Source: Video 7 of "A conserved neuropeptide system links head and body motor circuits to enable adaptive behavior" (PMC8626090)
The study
The authors ask how NLP-12 neuropeptides and two receptors, CKR-1 and CKR-2, act on motor circuits to shape worm movement on food and after removal from food. They use mutants, overexpression, light stimulation, silencing and calcium imaging.

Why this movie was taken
It illustrates the calcium imaging and tracking method. One adult worm moves freely on an agarose pad, filmed with a 2.5x objective. The flp-22Δ4 promoter drives the calcium sensor GCaMP6s (brighter when calcium rises) and mCherry (reference) in the SMD head motor neurons. Both channels were recorded simultaneously: mCherry left, GCaMP6s right. A region around the labelled cell bodies in the nerve ring was tracked afterwards; the red mark and green circle appear to be tracking overlays. Acquisition was about 15 frames per second; playback is sped up 4x. No clock or scale bar is visible. The caption does not state genotype or time since food removal.

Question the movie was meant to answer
Can the signal from these head neurons be followed in both channels while the worm moves, and how do the signal and posture vary over time?

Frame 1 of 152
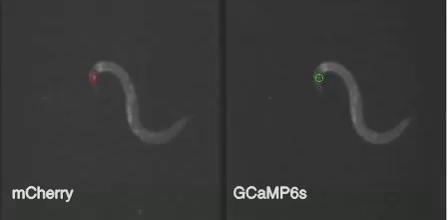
The system is a crawling adult worm and the SMD neurons that help steer its head. SMDs are four cholinergic motor neurons, a dorsal pair and a ventral pair, with cell bodies near the nerve ring. From other work, they drive head and neck muscles on opposite sides, and their activity is linked to head swings and sharp turns. Body-wall motor circuits and stretch feedback carry each bend toward the tail. NLP-12, a cholecystokinin-like peptide made mainly by the DVA neuron in the tail, can modulate these circuits through CKR-1 and CKR-2. The experiment asks whether SMD calcium can be followed as the head bends, with mCherry as a reference for changes in focus and movement.

Here the worm holds an S-shaped posture of alternating bends, with its head hooked sharply to one side, so muscle on the inside of that bend is probably contracted. One frame cannot tell a routine head swing from the start of a turn, or show travel direction. The tracked region sits just behind the nose, where SMD cell bodies belong, but the overlay hides much of their signal, and dorsal and ventral cells would be pooled at this magnification. The trunk's diffuse glow in both channels is probably largely gut autofluorescence, not SMD activity.

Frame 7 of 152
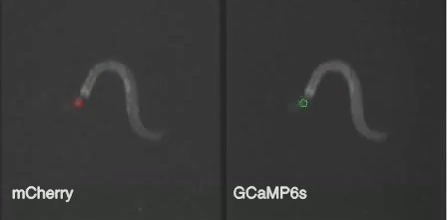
The worm is crawling forward, and its bends are travelling backward along the body. The head advances and the tail draws in behind it, while the trunk slides along nearly the same curved path. The bend that hooked the head now lies behind the neck, and the posterior bend is running out at the tail. This settles the travel direction and favours ordinary undulation: the hook did not tighten into a deep turn.

The nose keeps its original heading at first, then swings outward late in the interval, starting a bend to the opposite side. Head and neck muscles on the new inner side are probably contracting as those opposite relax, an alternation to which the opposing SMD pairs probably contribute. Stretch feedback could help pass the earlier bend toward the tail.

The tracked region stays behind the nose in both channels, so SMDs can be followed through this swing. No clear GCaMP6s change relative to mCherry can be read beneath the overlays, so SMD calcium during the swing remains unresolved.

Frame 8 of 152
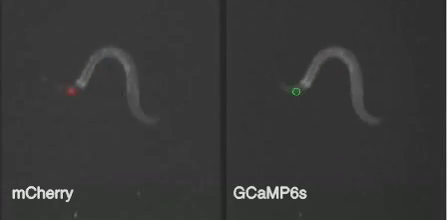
The worm is deepening the new head swing while it continues crawling forward. The nose had only begun to turn out of the old curve; it now points clearly to the other side, so head and neck form a sharper bend opposite to the large bend behind them. Muscle on the new inner side is probably shortening further, with one SMD pair perhaps favoured over its opposite. The trunk keeps almost the same shape, so the change is concentrated at the head, where a new wave would start before spreading backward. Most of the whole-body displacement is probably stage recentring, because debris shifts with it; the head's extra advance is the worm's own.

The tracked region lies between the nose tip and the front of the trunk glow, probably the anterior gut, as expected for cells near the nerve ring. Tracking therefore survives the swing, but the overlay still prevents reading GCaMP6s against mCherry.

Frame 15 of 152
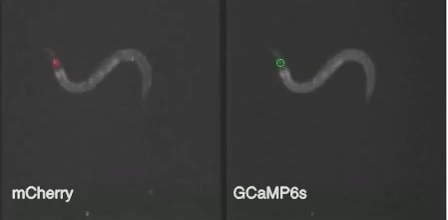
The worm completes this head swing and passes it down the body as a new wave. The nose keeps turning until the bend is sharpest just behind the head. The bend then broadens into a rounded curve in the anterior trunk as the worm crawls forward through it. The older large bend shifts toward the tail, and the small counter-bend at the tail tip disappears. This supports the earlier expectation that the bend would spread backward, probably through sequential activation of body-wall motor neurons aided by stretch feedback.

Late in the interval the head nearly straightens and the nose tips slightly back the other way. Head muscle on the formerly inner side is probably relaxing, perhaps as drive shifts toward the opposing SMD pair. The swing therefore ends as ordinary steering, not a deep turn.

The tracked region stays between nose and anterior gut in both channels throughout, but SMD calcium still cannot be read beneath the overlays.

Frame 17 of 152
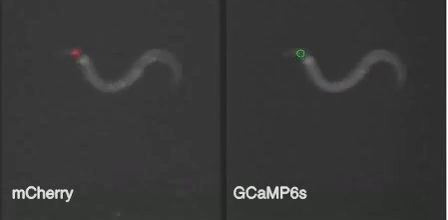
The worm begins the opposite half of its head-swing cycle while still crawling forward. The nose, which had only tipped back slightly, now swings well out of the line of the neck. Head and neck therefore form a fresh bend opposite to the rounded curve in the anterior trunk. Muscle on this new inner side is probably shortening as its opposite relaxes, and the opposing SMD pair may be contributing.

Measured against debris on the pad, the two large trunk bends stay almost in place while the head advances and the tail slides up into the last curve. The body thus follows its own track with little slip, so each bend shifts toward the tail relative to the body. Most of the apparent displacement of the whole worm is stage recentring.

Tracking stays with the head in both channels through this reversal of bending, but the overlays still leave SMD calcium unreadable. The trunk also blurs slightly, a reminder of why GCaMP6s needs the mCherry reference.

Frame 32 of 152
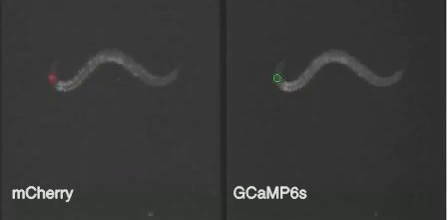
The worm completes one head swing and launches the next to the opposite side while crawling forward. The nose continues its bend until the head is nearly perpendicular to its earlier heading, then straightens and reverses, ending in a sharp hook the other way. This alternation probably reflects drive switching between opposing head muscles, with the SMD pairs as likely contributors. The hook resembles earlier swings at their deepest, so it does not yet indicate a turn.

The first swing becomes a rounded bend that travels to mid-body, while the older bend moves into the posterior and the last one runs out at the tail. Successive swings therefore seed successive body waves, supporting head-to-tail propagation.

The trunk, now in sharper focus, shows a granular glow in both channels, strengthening the gut-autofluorescence reading. Tracking survives both swings, but SMD calcium remains unreadable beneath the overlays. If opposing SMD pairs alternate, pooling them could also mask side-specific changes.

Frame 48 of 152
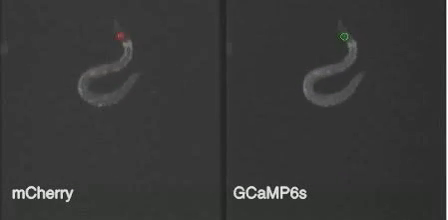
The worm makes a deep turn while still crawling forward, and the hook already forming at the head was its start. The head keeps curling to the same side until head and neck point back along the trunk in a U, turned about 190 degrees from the mid-body, clearly beyond the earlier swings. At the tightest point the nose tip reaches the edge of the trunk, so brief contact cannot be excluded. Muscle on the inner side probably stays contracted longer than in earlier swings. From other work, SMD activity promotes such steep bends, so prolonged drive from one SMD pair is a plausible contributor.

The nose then swings away from the trunk and continues into an opposite bend, ending the curl and setting a new heading. Relative to debris, the U stays almost fixed on the pad as the body slides through it. It therefore reaches mid-body, while the older bend runs out at the tail. No backing up is visible, so this turn happened without a reversal.

Tracking holds through the turn in both channels, but the overlays still hide whether GCaMP6s rose relative to mCherry.

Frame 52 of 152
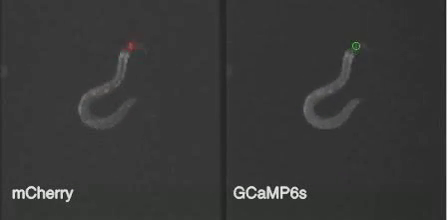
The worm's forward crawl slows and stalls while its head swings back toward the side of the deep turn. In the first half of the interval the head still advances and the tail draws in around the large U. Then, relative to debris, the tail stops and the head moves almost only sideways, so head steering continues after forward progress has halted. The nose comes into line with the neck, crosses over and ends pointing sideways to the trunk. Muscle on the newly inner side is probably contracting as its opposite relaxes, perhaps with drive shifting between opposing SMD pairs. B-type drive to the body may be falling, but a stall alone cannot tell a pause from a change of direction.

The U stays fixed on the pad. The anterior trunk behaves differently: its counter-bend flattens, and this segment shifts sideways inside its earlier curve. Track-following is therefore lost there, probably because straightening muscle pulls the segment across the bend.

Tracking follows this rapid swing in both channels even as the nose fades. The overlays still prevent a calcium reading, and one swing cannot show whether another deep turn is starting.

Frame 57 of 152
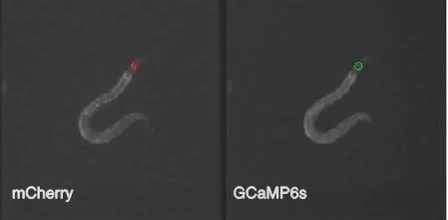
The worm, already stalled, switches from its forward crawl into a reversal. At first the nose curls further toward the side of the earlier deep turn, but it peaks as a hook and then relaxes until head and neck are nearly in line. This swing therefore does not become a second deep turn, and inner-side head muscle, perhaps with its SMD drive, is probably relaxing.

From about frame 55, as the head straightens, the tail, until then almost stationary relative to debris, pushes outward and its tip bends the opposite way. The head draws back slightly while the U stays in place, so the body is starting to slide tail-first around it. Flattening of the anterior bend cannot by itself explain the tail's advance. In other work, AVA interneurons and A-type motor neurons drive backward crawling, with waves starting near the tail; a switch to that circuit is likely but not measured here.

At the hook's peak (frames 53 to 54) the nose tip flashes in both channels ahead of the tracked region while the trunk keeps its brightness and sharpness, so this is not evidence of SMD calcium, which remains unreadable at this switch.

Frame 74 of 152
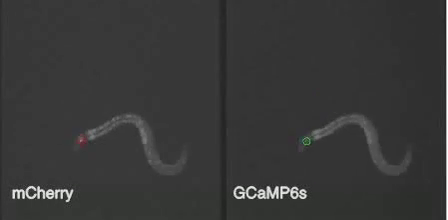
The worm has reversed in earnest, confirming the switch suspected earlier. The tail leads along a curved path and the trunk follows, so the deep-turn U passes from mid-body to the neck and runs out at the head. Behind it, the bend begun at the tail moves into mid-body, and the tail then hooks to the opposite side. Waves thus travel tail to head, as expected if A-type motor neurons now dominate. Because the worm backs out along the U, by more than half a body length, its tail-to-head axis returns to within a few degrees of its direction before the U swung it round: the reversal undoes the deep turn's reorientation.

While it is drawn around the U, the nose mostly trails along the path without the alternating swings of forward crawling. In other work, tyramine from RIM suppresses head movements during touch-evoked reversals through LGC-55 (PMC3614513); whether it acts here is unknown. Only at the end does the nose flip across the neck, leaving a slight opposite bend. That could be the next wave reaching the head or renewed head steering, perhaps with SMD input. The tail still extends slightly, so forward crawling has not visibly resumed.

Tracking survives the reversal, but the overlays still hide SMD calcium.

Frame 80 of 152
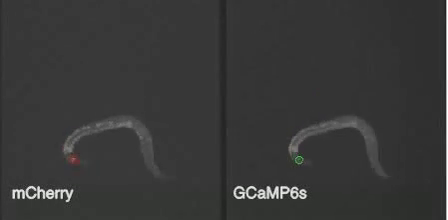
The worm ends its reversal and resumes forward crawling, steering straight into a head bend. The tail stops extending and is drawn in, so its terminal hook runs out at the tip, while the large mid-body bend stays nearly fixed as the trunk slides through it. Drive has probably returned to AVB interneurons and B-type motor neurons, known from other work to promote forward movement.

The head's flip across the neck now looks like the start of this bend, rather than the last reversal wave. It deepens steadily until the nose points back beneath the trunk, on the inner side of the mid-body bend. The weak counter-bend between them flattens, leaving the body more C-shaped than S-shaped. Contraction of the inner head and neck muscles, perhaps with biased SMD drive, could explain this. Head and neck turn about 115 degrees from the mid-body, no more than in the worm's ordinary swings and far less than in the U before the reversal. Reversals followed by sharp turns are a common way for worms to reorient, but this bend is not yet deep enough to count as one, and the head has not touched the body.

Tracking follows the curling head; SMD calcium remains unreadable.

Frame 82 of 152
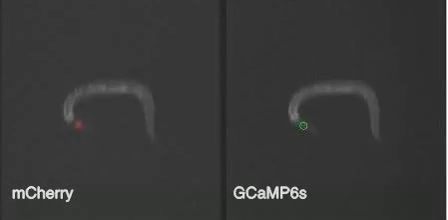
The worm keeps crawling forward through its post-reversal turn, and the bend that began at the head now includes more of the anterior trunk. The curve behind the head becomes longer and rounder, while the tail loses its last outward flick, straightens and draws in behind the mid-body bend. The anterior and mid-body bends now curve the same way, with an almost straight segment between them, so the body forms an open C. Muscle along this shared inner side is probably contracted over a longer stretch, as B-type motor neurons and stretch feedback pass the head bend backward.

The nose still points across the inside of the C, but its hook does not deepen and may be starting to open. Any SMD bias that helped start the turn could therefore be levelling off, though this is a guess. The head has not reached the body.

Tracking survives a brief blur, probably from stage recentring; the overlays still hide SMD calcium.

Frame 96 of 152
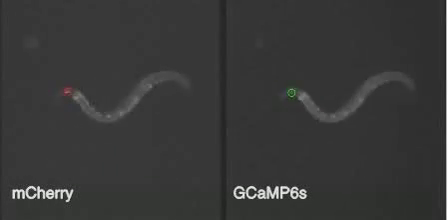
The worm leaves its post-reversal bend and returns to ordinary forward undulation. The hook opens, confirming the easing suspected earlier, and the nose swings across the neck into a bend on the opposite side. This counter-bend deepens until the nose points partly back along the outside of the anterior trunk, then the head straightens and tips the other way. Inner-side head muscle has probably relaxed while its opposite contracted, plausibly with drive passing between opposing SMD pairs.

The counter-bend rounds out and moves into the anterior trunk as the two same-sided bends of the C merge into one arch that shifts toward the tail. The old tail bend runs out, so the body becomes S-shaped again. The head never touches the body and ends facing roughly where the mid-body segment of the C had pointed. Bend and counter-bend reach about the same depth and cancel, so this sequence behaves as one undulation cycle, not a reorienting turn.

As the nose swings across the neck it flashes in both channels (frames 85 to 86), ahead of the tracked region and with the trunk unchanged, so the flash does not report SMD calcium. Tracking survives this large swing, but the calcium remains unreadable beneath the overlays.

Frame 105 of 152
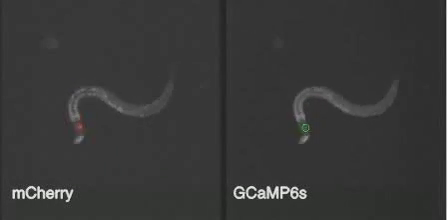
The worm carries through the head swing it had just begun and crawls forward into it, so a fresh bend enters the body. The nose first swings quickly across the neck until it hooks back toward the inside of the curve. The hook then eases as the neck and anterior trunk follow around the bend, and the nose finally tips the opposite way. Inner-side muscle has probably shortened and begun to relax at the head, while B-type motor neurons and stretch feedback pass contraction backward. The opposing SMD pair may be helping to start the next swing.

Measured against debris, the two trunk bends stay nearly fixed as the tail draws in and its old arch runs out. This is low-slip forward undulation, although the head now travels roughly across its former heading.

The nose tip flashes again in both channels, ahead of the tracked region, as it flips out of the hook. The trunk stays equally sharp and bright, so a lift or roll of the head is likelier than a focus change across the field or SMD calcium, which remains unreadable.

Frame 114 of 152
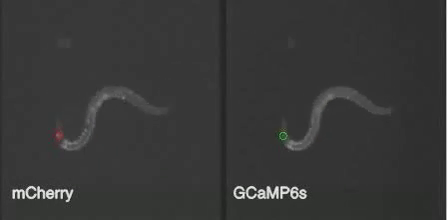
The worm drives its next head swing into a wide bend while crawling forward. The nose, which had only just tipped over, quickly swings nearly perpendicular to the neck, then keeps curling until it points back alongside the anterior trunk in an open U, well clear of it. Inner-side head and neck muscles are probably contracted along this curve, perhaps with biased SMD drive. The U is clearly shallower than the earlier deep turn: head and neck turn about 130 degrees from the mid-body, against about 190 then, and less than in the opposite swing just before. It is therefore within the range of the worm's ordinary swings, and a lasting change of heading is not established.

The neck and anterior trunk follow into the new curve, the older arch moves to mid-body, and the last bend flattens as the tail draws in. This fits continued head-to-tail propagation.

The nose tip brightens and fades within single frames in both channels during the swing while the trunk stays sharp, which fits changing head orientation or a lift of the nose. Tracking stays behind the nose throughout, but SMD calcium remains unreadable beneath the overlays.

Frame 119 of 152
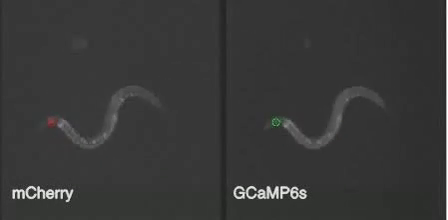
The worm ends the wide bend and swings its head to the opposite side while crawling forward, so the U becomes another body wave rather than a lasting turn. The nose holds along the inside of the U briefly, flips outward quickly, then crosses the line of the neck more slowly into a shallow counter-bend. Formerly inner-side head muscle is probably relaxing as its opposite contracts, perhaps with drive passing to the opposing SMD pair. The nose now points roughly along the body's overall tail-to-head axis, which has turned only slightly, as expected for a bend within the ordinary range.

Relative to debris, the U and the arch behind it stay almost fixed while head and tail advance by similar amounts. The U thus opens into a rounded bend of the anterior trunk, the arch shifts toward the tail and the terminal counter-bend runs out, as expected for low-slip forward undulation.

Tracking follows the rapid flip in both channels, but SMD calcium remains unreadable.

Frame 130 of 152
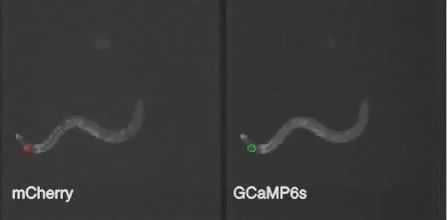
The worm completes a full head swing and starts the opposite one while crawling forward, feeding another bend into the trunk. The shallow counter-bend deepens quickly until the nose points roughly perpendicular to the body's overall axis, then eases as the neck follows around it. The nose next flips rapidly across the neck and ends hooked to the other side. Head muscle on the first inner side has probably relaxed as its opposite shortened, plausibly with drive passing between opposing SMD pairs.

Behind the head, the swing becomes a rounded arch in the anterior trunk. The former U shifts into the posterior half and grows shallower, while the last arch runs out at the tail. These bends stay nearly fixed relative to debris, so the worm is still undulating with low slip. Its course remains along its earlier axis, supporting the view that the U was not a lasting turn.

The nose tip brightens again in both channels as it flips, as focus or orientation would predict. Tracking holds, but SMD calcium remains unreadable.

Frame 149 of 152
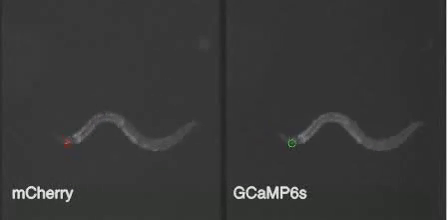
The worm completes nearly one full cycle of forward undulation, with its head bending to one side, then the other, and finally tipping back toward the first. The nose hooks until it is nearly perpendicular to its course, flips quickly across the neck, then eases from a deep opposite bend. The opposing head muscles have probably alternated in contraction, with SMD pairs a plausible but unmeasured source of drive.

The first bend travels into the posterior trunk and the second becomes an arch in the anterior trunk, while the older arch runs out at the tail. These bends drift back only a little relative to debris as the worm advances much farther, so most of each wave becomes forward progress along the same course.

The nose tip dims at first, flashes strongly in both channels at the depth of the first hook (frames 133 to 135), then stays dim through the opposite bend and as the head returns to its starting side. Its brightness therefore does not simply follow bend direction. The trunk stays sharp during the flash, so a lift or roll of the nose fits better than a focus change across the field. Tracking holds through the cycle, but SMD calcium remains unreadable beneath the overlays.

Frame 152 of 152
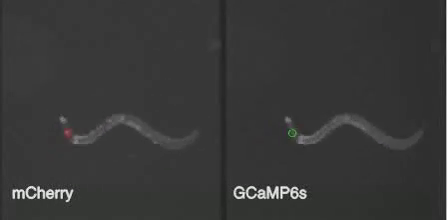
The worm deepens its next head swing as it crawls forward, so another bend is entering the body when the movie ends. The nose, which had only tipped toward this side, turns until it points almost perpendicular to the course, and the front of the trunk begins to curve after it. Inner-side head and neck muscles are probably shortening further, perhaps with more drive from one SMD pair. Behind them, the arch slips back slightly relative to debris while head and tail advance, and the terminal bend shrinks at the tail tip.

The nose tip brightens again in both channels, on the same side where it had just been dim, so a change in focus or orientation during the swing remains likelier than calcium.

Tracking has therefore held through forward crawling, deep bends and a reversal. Whether SMD calcium varied with them needs the extracted GCaMP6s-to-mCherry ratio; these overlaid frames cannot show it.

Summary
An adult worm crawls by bending its head from side to side and passing each bend along its body. From other work, dorsal SMD neurons are active in dorsal head bends and ventral SMDs in ventral ones (PMC6010301), while B-type and A-type motor neurons power forward and backward waves. The movie shows posture directly; the neural drive is inferred. No clock is visible, so times are frame numbers.

From frames 1 to 32, head swings become body waves that travel toward the tail with little slip. Around frame 39 the head curls into a deep U, with the nose at the edge of the trunk, and by frame 48 it has swung back out. The crawl stalls by about frame 50. From about frame 55 to 73 the tail leads, waves run toward the head, and the worm backs out of the U to its earlier body axis. By frame 80 it is crawling forward again into a head bend of ordinary depth, which a counter-bend cancels by frame 96. A wide bend at frame 114 becomes an ordinary body wave by frame 119. Forward undulation then continues to frame 152, when a new head bend is forming.

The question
Partly answered. The tracked region stays about a tenth of the body length behind the nose, where SMD cell bodies belong, in both channels through forward swings (frame 32), a deep turn (frame 39), a reversal (frame 70) and the final swing (frame 152). Following these neurons in a moving worm is therefore feasible, although the overlay largely hides the cells, so tracking accuracy cannot be checked.

Posture over time is clear: alternating head swings, one deep turn, a pause and one reversal. Variation in SMD calcium is not readable in any frame. It needs the extracted GCaMP6s-to-mCherry ratio, aligned with bend angle. Even then, pooled dorsal and ventral SMDs could hide opposite changes.

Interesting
1. The only distinctly deep bend turned the body axis by about 85 degrees, and the reversal that followed brought it back to within a few degrees. Head and neck turned about 190 degrees from mid-body in that bend, against peaks of up to about 160 in the other swings, including those at frames 80 and 114, which became body waves. Backing out along the same track may cancel a turn. Confidence is high in the geometry, low in generality, from one event. Test: across many worms, relate reversal length after a deep turn to the heading change that remains, then silence SMDs with light during the turn.

2. Alternating head swings largely cease during the reversal (about frames 55 to 73). Head steering may be actively suppressed, perhaps by tyramine, or the head may simply be pulled along. Confidence is moderate in the behaviour, low in the cause. Test: score reversals in tyramine-deficient *tdc-1* mutants while recording SMDs.

3. The nose tip flashes eight times, first at frame 53 and last at frame 150, for one to three frames each, in both channels and ahead of the tracked region. The trunk stays sharp, and seven of the eight come with the nose bent or flipping to the same side, though many swings to that side bring no flash. The head may lift or roll as it swings and catch more light; fluorescence from unidentified tissue could contribute. Confidence is high that the channels change together, low about the source. Test: image the head at high magnification through focus, including unlabelled worms.

